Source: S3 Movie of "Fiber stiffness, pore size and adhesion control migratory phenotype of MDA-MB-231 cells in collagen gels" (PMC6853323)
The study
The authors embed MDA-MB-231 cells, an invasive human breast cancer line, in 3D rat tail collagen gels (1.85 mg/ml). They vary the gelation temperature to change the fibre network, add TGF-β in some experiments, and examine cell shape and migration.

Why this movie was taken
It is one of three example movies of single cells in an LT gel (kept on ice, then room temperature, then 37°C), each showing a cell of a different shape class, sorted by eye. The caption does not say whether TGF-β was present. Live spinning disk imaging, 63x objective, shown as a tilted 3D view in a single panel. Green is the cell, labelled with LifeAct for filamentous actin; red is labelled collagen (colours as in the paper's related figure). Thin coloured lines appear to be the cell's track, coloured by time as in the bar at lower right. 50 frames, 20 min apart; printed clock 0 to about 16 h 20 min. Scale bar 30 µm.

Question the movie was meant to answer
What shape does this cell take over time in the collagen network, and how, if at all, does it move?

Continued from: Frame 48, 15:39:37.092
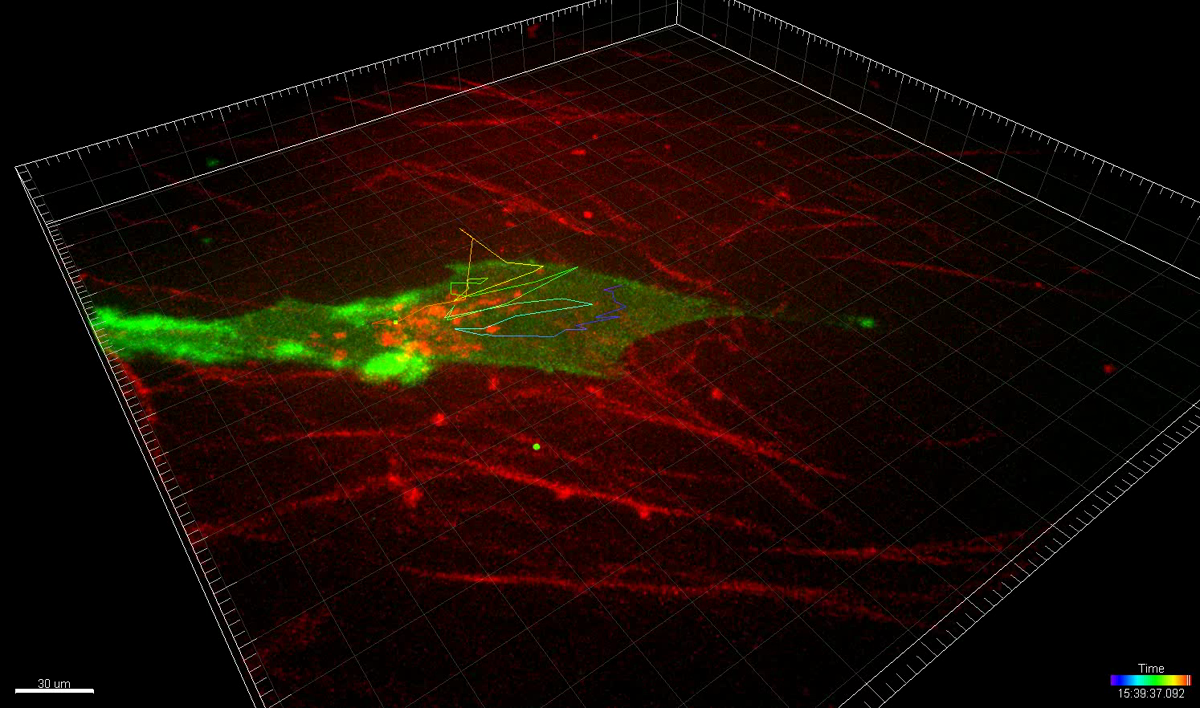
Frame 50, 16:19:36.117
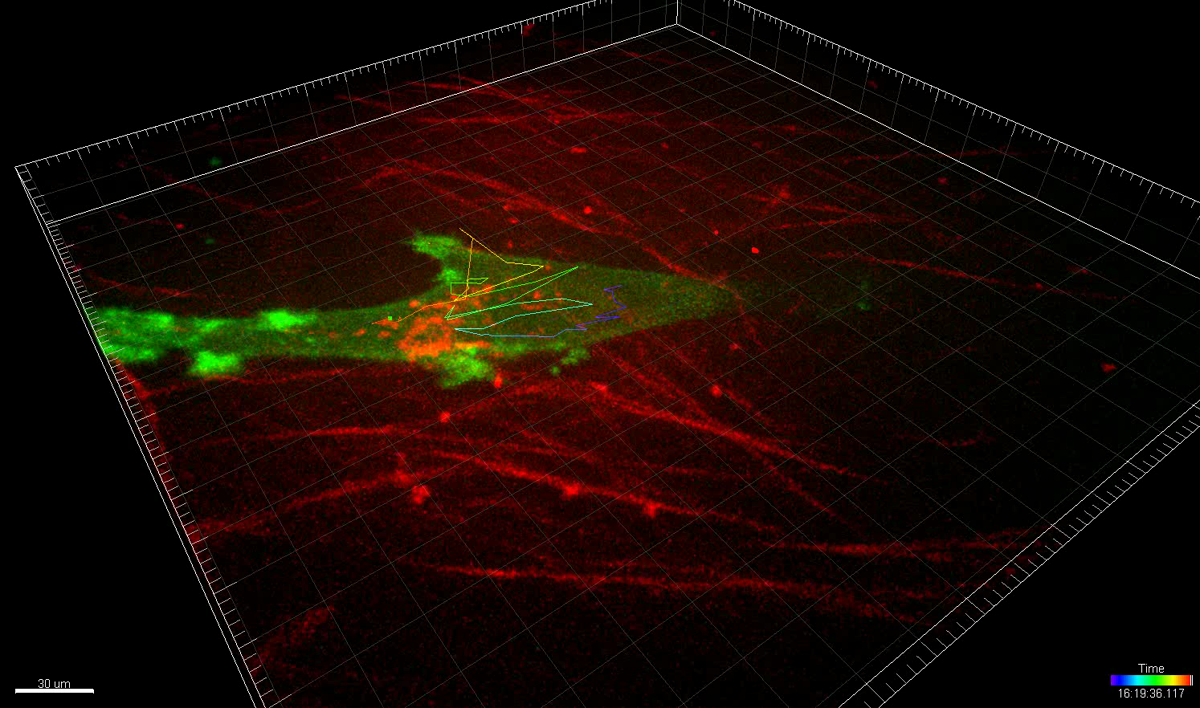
The cell ends the movie elongated, still holding its main arm at the volume edge. By 16:00 most flank lobes near the body have gone, leaving a smooth shaft with LifeAct concentrated toward the tip. By 16:20 lobes have returned along the arm and flank, and the neighbouring corner has put out a branch of very roughly 20–25 µm with an actin-rich tip, without the main arm visibly retreating; this new attempt is not yet a reversal.

The collagen strand beside the main tip bends inward by very roughly 5–8 µm at 16:00, then relaxes, consistent with a pulse of pulling. The rear flank corner withdraws and its curved strands become less evident, suggesting released tension. The trailing process's tip brightens, then fades. Collagen spots stay clustered, by 16:20 in a roughly ring-like group, perhaps internalised material around an organelle.

Overall, the cell cycles between branched and spindle-like mesenchymal shapes while the broad part of its body creeps very roughly 40–50 µm toward the favoured arm. That is slow travel beneath large, mostly reversible arm movements.

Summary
This cancer cell works as a set of competing arms around a slowly creeping body. LifeAct-rich tips push out along the matrix, and arms that fail collapse back at 3–4 µm/min, probably under actomyosin tension as adhesions give way. It starts polygonal with one long process (0:00), then shifts its dominant protrusion to the opposite end and becomes roughly spindle-like (2:20). The new arm reaches the volume edge by 4:20, then collapses just before 6:20. It regrows and is lost by 8:40, leaving a compact body with an actin-rich flank lobe. From about 9:00 two neighbouring arms alternate: the main arm is out near 10:00 and 11:40–12:00, the neighbour dominates by 12:40–13:20, and the main arm returns by 14:40 and is held to 16:20. A collagen strand near the main tip bends inward by very roughly 5–8 µm when the arm is out and relaxes when it is lost, suggesting elastic pulling. Meanwhile the broad rear draws forward, very roughly 40–50 µm between 2:20 and the end, leaving a thin tail, and collagen spots build up within the cell outline.

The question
The cell has no single stable shape. It cycles from polygonal (0:00) to spindle-like (2:20), compact with a flank lobe (8:40), branched (13:20) and finally elongated (16:20). It stays mesenchymal-looking throughout and never becomes fully round; since the companion movies show the amoeboid and round classes, this is presumably the elongated example. It moves mainly by reaching and retracting. The drawn track follows the cell's centroid, so its large loops mostly record arms growing and collapsing. Against fixed collagen the body itself advances slowly toward the main arm, about 3 µm/h, and it ends clear of a collagen strand it had overlapped. These distances are approximate because the view is tilted and the arm leaves the imaged volume. One cell also cannot show that this gel or TGF-β caused the behaviour.

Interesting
1. The neighbouring arms seesaw: from 8:40 to the end, one is short when the other is long (rank correlation of tip positions about −0.9), suggesting competition for actin, membrane or adhesion. I am fairly confident of the alternation but unsure of its cause, and both were out together near 7:40–8:00 and again at 16:20. Cutting one arm with a laser, or activating Rac in it optogenetically, while measuring the other would test this.

2. The main arm repeatedly reuses nearly the same path. An aligned fibre, a matrix channel cleared earlier, or a persistent internal polarity could guide it. Reuse is fairly clear, but the mechanism is a guess. Fibre imaging at higher resolution, protease inhibition and microtubule disruption would help separate these.

3. Collagen spots accumulate in the cell. They multiply after actin-rich flank lobes spread over collagen bundles (about 2:40–4:20), and by the last three hours cover roughly two to three times the area they did at 2:00, although the surrounding labelled gel has dimmed by about half. They cluster and move with the cell. This suggests collagen uptake, which MDA-MB-231 cells are known to do largely by macropinocytosis (PMC10791009). I am moderately confident, since spots on the surface are not excluded. Optical sections with membrane and lysosome markers, plus a macropinocytosis inhibitor, would test this.

